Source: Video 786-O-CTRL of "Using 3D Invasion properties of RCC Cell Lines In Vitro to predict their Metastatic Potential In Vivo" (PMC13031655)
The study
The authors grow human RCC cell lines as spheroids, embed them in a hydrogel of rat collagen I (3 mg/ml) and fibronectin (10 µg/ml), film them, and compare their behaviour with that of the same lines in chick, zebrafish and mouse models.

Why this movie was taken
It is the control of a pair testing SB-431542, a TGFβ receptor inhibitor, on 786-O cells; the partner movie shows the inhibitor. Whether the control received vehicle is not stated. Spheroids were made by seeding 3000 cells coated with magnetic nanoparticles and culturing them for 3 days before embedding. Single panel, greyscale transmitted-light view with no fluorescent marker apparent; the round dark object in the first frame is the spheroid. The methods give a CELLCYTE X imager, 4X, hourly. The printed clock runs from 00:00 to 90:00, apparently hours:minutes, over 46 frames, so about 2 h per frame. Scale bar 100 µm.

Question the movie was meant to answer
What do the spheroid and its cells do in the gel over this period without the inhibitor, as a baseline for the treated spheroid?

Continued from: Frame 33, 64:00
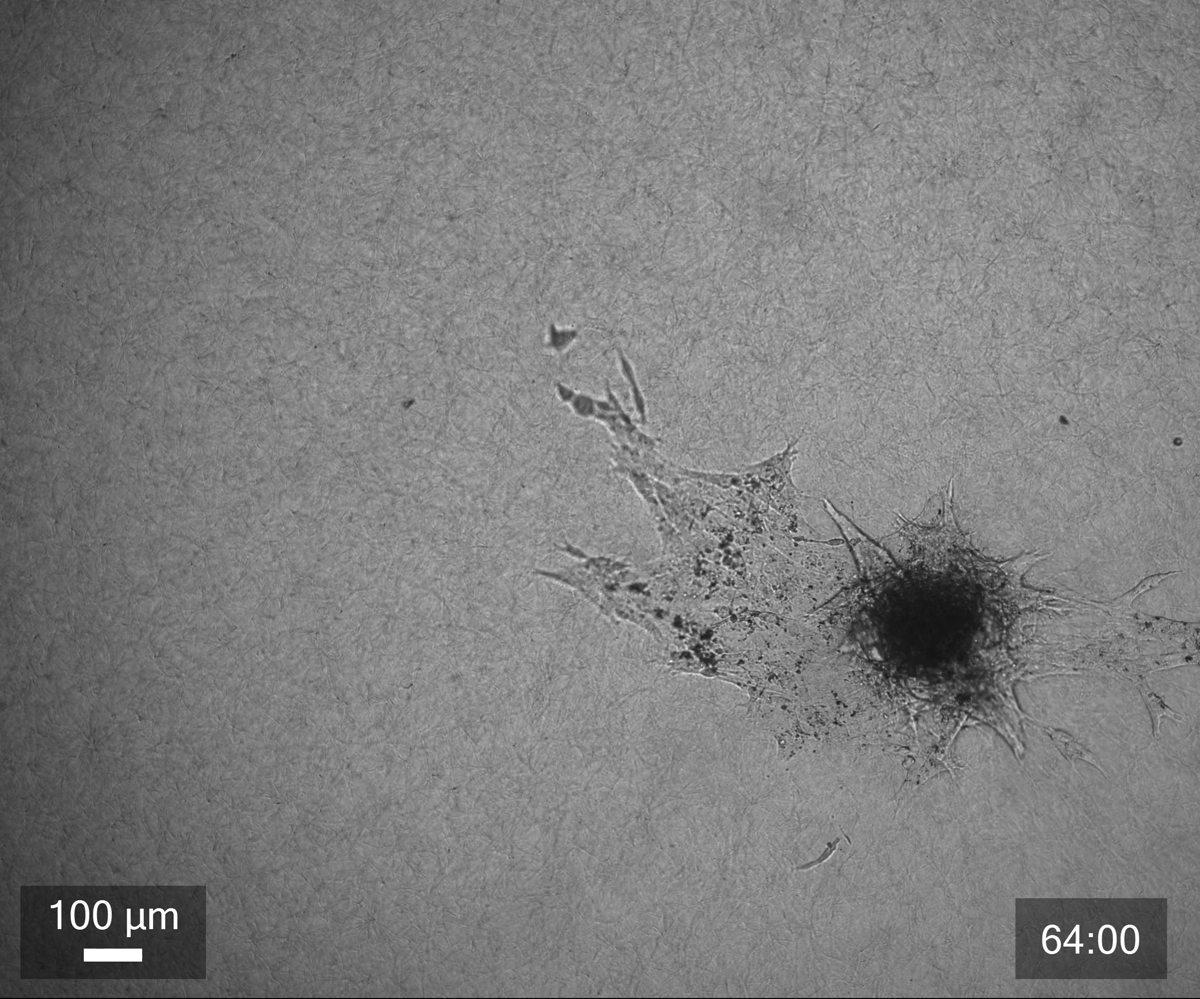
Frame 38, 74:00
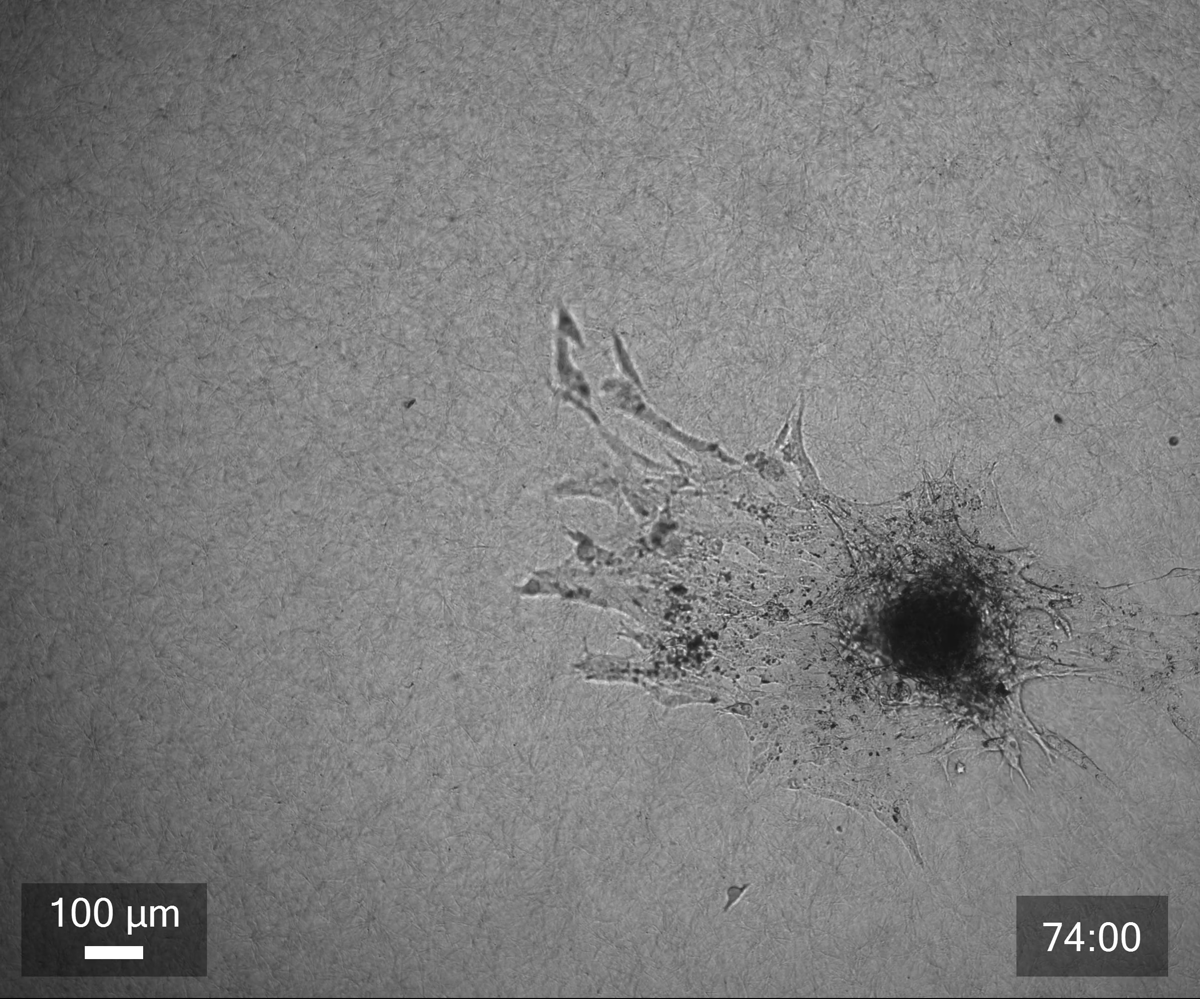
The invading 786-O cells now rejoin the spheroid along a broad side, and their front breaks into several fingers. On the flank facing the group, the prominent rim spike meets the sheet by about 70 h. By 74 h a smooth, concave cell margin runs from the group's corner to the spheroid, and granule-bearing cells fill the gap. Meanwhile the opaque core shrinks from about 190 to 165 µm inside a widening, looser halo, so cells are probably spreading out of it, though compaction may contribute.

The farthest tips barely advance, but a rounded gap between the main strands fills with new short fingers from 70 h, suggesting that more cells have become leaders. The free cells ahead elongate and rejoin as chains by 74 h, strengthening the case for reversible contacts. The margin away from these strands spreads too, sending out a pointed protrusion.

The lone cell moves about 150 µm by 70 h, then nearly stops, so its motility is intermittent.

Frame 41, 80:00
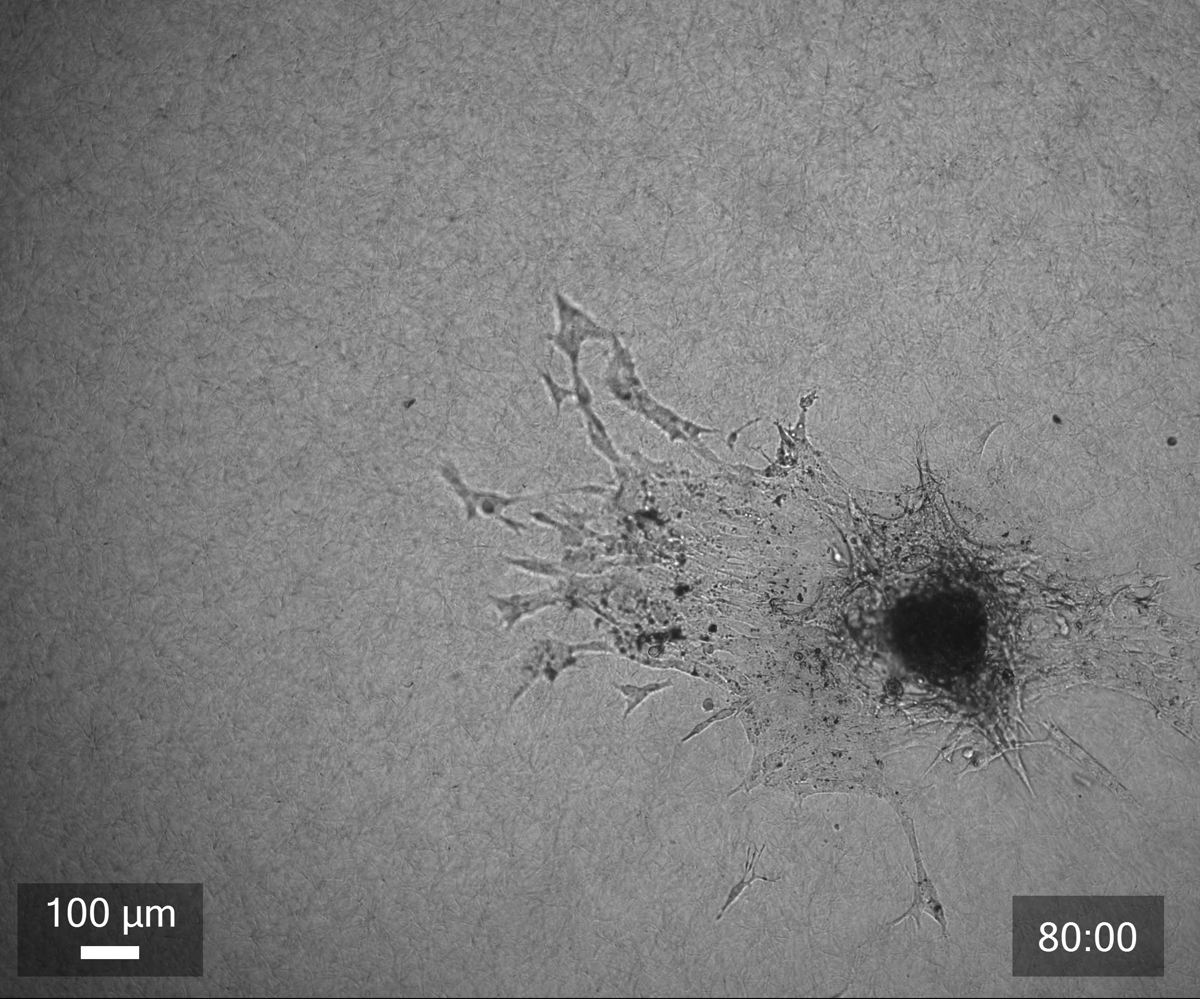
The 786-O front resumes forward invasion, now by sending out single leaders. One finger between the main strands extends its tip about 170 µm from 74 to 78 h, then by 80 h shortens and thickens into a branched cell held by a thin link, as if a leader is pulling its body forward and loosening from its followers. A second cell leaves the group's margin by 78 h. The pointed protrusion on the margin away from the strands proves to be an emerging cell: its body moves out along it, trailing a process over 100 µm long.

Contacts also form, as the two chains farthest ahead join at their tips by 80 h. Behind the front, fine striations run toward the spheroid, suggesting that cells, and perhaps collagen, are aligning along shared tension.

The core holds near 165–170 µm, so its shrinkage has paused, while spindle-like forms become more distinct in its halo. The lone cell barely travels but elongates and branches, perhaps probing before moving again.

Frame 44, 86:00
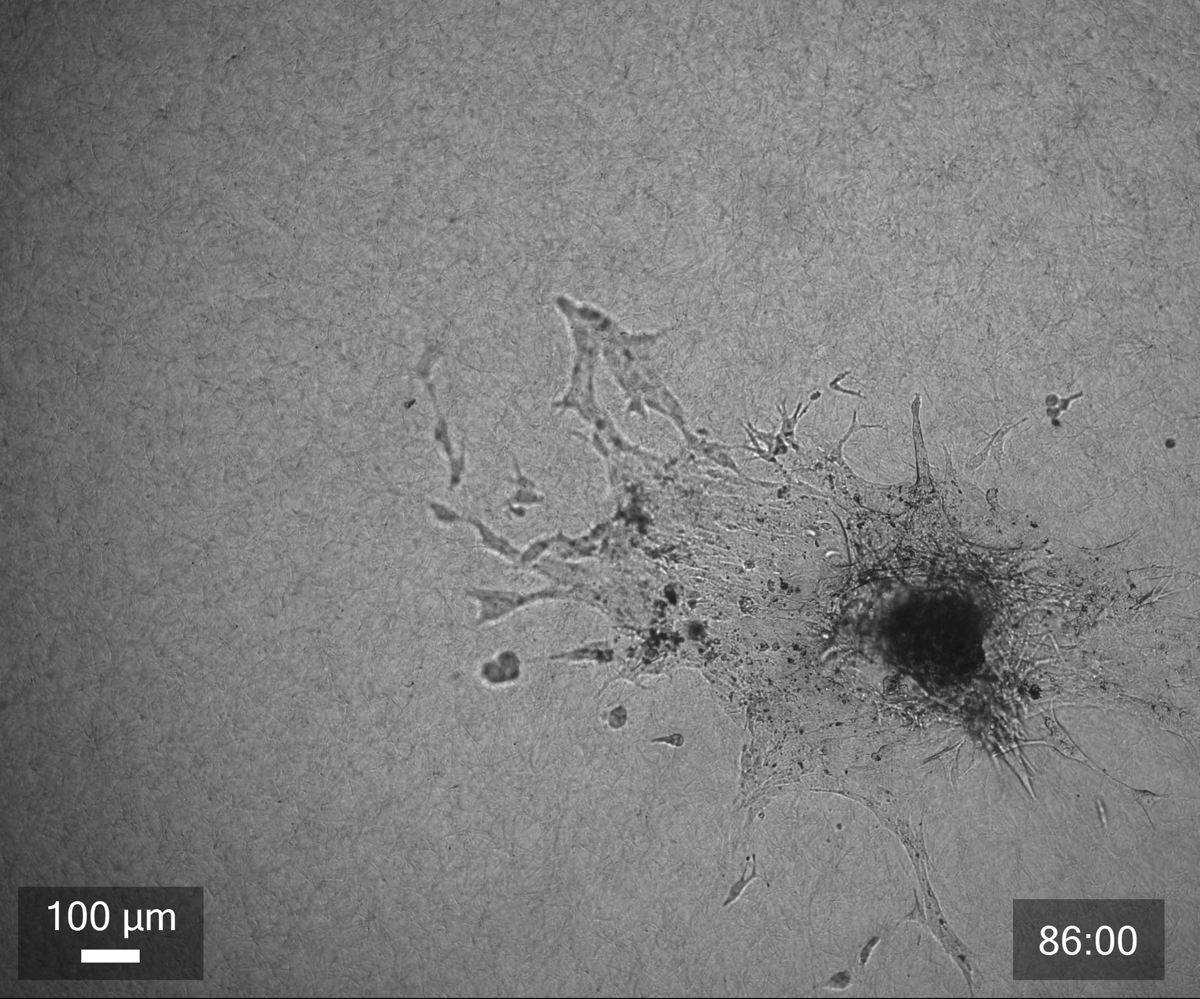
The 786-O front is shedding leaders while followers occupy the path behind them. The finger cell held by a thin link stretches from 82 h and by 86 h is free, as two bodies joined by a thin thread. Its tip has moved about 200 µm, but partly along the front, so it lies only about 100 µm farther from the core. The cells behind it remain a branched chain tied to the group, so detachment does not dissolve the strand.

Another leader pulls forward by 84 h, then lies rounded and two-lobed at 86 h, apart from a trailing spindle. This fits division, though chromosomes are not visible. A nearby free cell rounds at 84 h and stays rounded, which could be mitosis, retraction or death.

The flank of the spheroid beside the group's corner also sheds cells: arched spindles lie free there by 82 h, and the farthest becomes a cluster with two round lobes at 86 h, again compatible with division. Dissemination is thus not limited to the strands.

The two joined chains broaden into a web without advancing. The emerging cell on the other margin moves its tip at least 110 µm, to the edge of view, and its thin trailing process becomes a thicker branched strand, so other cells are probably following. The core remains roughly 165–170 µm, with no further clear shrinkage.

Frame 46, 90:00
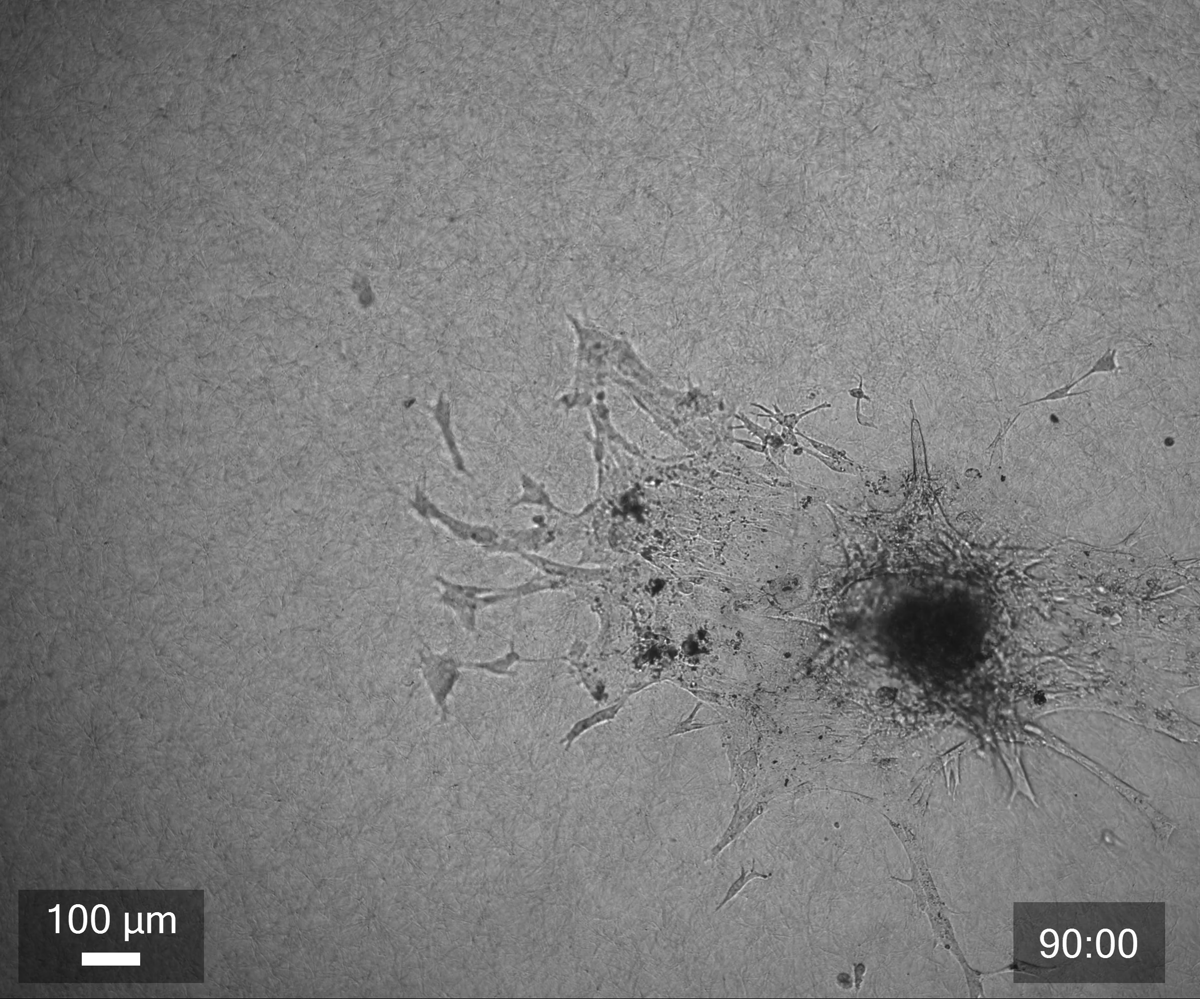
The 786-O cells keep exchanging individuals between the invading group and the gel, without exhausting the spheroid by 90 h. The two linked bodies that had detached from the front part by 88 h and are separate cells. One stays nearby, while the other moves outward at roughly 40 µm/h, ending about 1.15 mm from the core centre.

The two-lobed cell respreads by 88 h and reconnects to the group through a trailing spindle; its neighbour, previously rounded, elongates and rejoins the margin. This argues against death, and mitosis remains plausible. Another free cell reconnects by a curved process, while the rounded cluster beyond the spheroid gives way to a long-tailed spindle by 88 h.

Several fingers gain about 40–60 µm, but the web's tip withdraws slightly. The opaque core does not clearly shrink. This baseline is thus mixed strand and single-cell invasion with reversible contacts; its TGFβ dependence requires the inhibitor movie.

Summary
786-O cells begin as a cohesive spheroid about 260 µm across and progressively become an invading network. Invasion needs grip, protrusion and contraction, presumably through integrins, actin and myosin, while cell-cell contacts decide whether cells move together or alone. In other assays, silencing fibronectin or integrin α5/β1 slows 786-O migration, and silencing fibronectin also lowers TGFβ1 production (PMC6600362), so the fibronectin in this gel could supply grip and support TGFβ signalling. The border is smooth at 0 h, roughens from about 6 h and sends out slender projections from 12 h. A broad outgrowth follows at 18–22 h, and by 26–28 h single cells are leaving. Two main strands lengthen at up to about 20 µm/h and merge around 52 h. Their fronts nearly stall at 58–64 h while followers widen the group, which rejoins the spheroid broadly by 74 h. Single leaders then renew the advance from 74 to 90 h, some detaching and others reconnecting. The opaque core narrows gradually from about 235 to 165 µm by 74 h and does not clearly shrink further. It seems to supply cells, although compaction may contribute and proliferation was not measured.

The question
The movie answers the descriptive question clearly for this one spheroid. Without the inhibitor, 786-O cells invade extensively by attached multicellular strands and by single spindle-shaped cells. The 0 h frame shows no invasion, 34 h shows both modes, 58 h the merged strands, and 80–90 h the broad fingered group with free cells. Invasion is uneven, and some cells leave the field, so total spread is underestimated.

As a treatment baseline the answer is partial. In the inhibitor partner the spheroid still sends out sheets, a strand and some single cells, but later and less far: its farthest attached edge is about 210 µm from the core centre at 34 h and 660 µm at 90 h, against about 440 and 940 µm here. That direction fits a contribution of TGFβ-receptor signalling. It is one spheroid per condition, the partner started slightly smaller, and vehicle use is unstated, so replicates are needed.

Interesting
1. The cells spread much farther on one flank, as a thin, translucent sheet, while the spheroid rim makes shorter spikes. Another 786-O spheroid from the same study sends strands in several directions, so the one-sidedness is probably local: the sheet may follow a gel interface or weakness rather than penetrate dense collagen. Confidence in the asymmetry is high; in its cause, low. Confocal z-stacks with collagen reflection, at varied embedding depths, would test this.

2. Leaders detach, and free cells later rejoin strands, the group or the spheroid rim (22, 44–46, 54–58, 64, 74–80, 88–90 h). Contacts may be weak and renewable, allowing switching between single and collective movement. Confidence is moderate because junctions are unseen. Mosaic nuclear labels with a live N-cadherin reporter, followed by N-cadherin knockdown, would test it.

3. Dark granules spread with the group and form clumps behind the front by 80–90 h. Cells may carry magnetic nanoparticles outward, marking their spheroid origin or altering motility; debris is an alternative. Confidence is high for the spread, low for identity. Iron staining and particle-free spheroids would distinguish these possibilities.

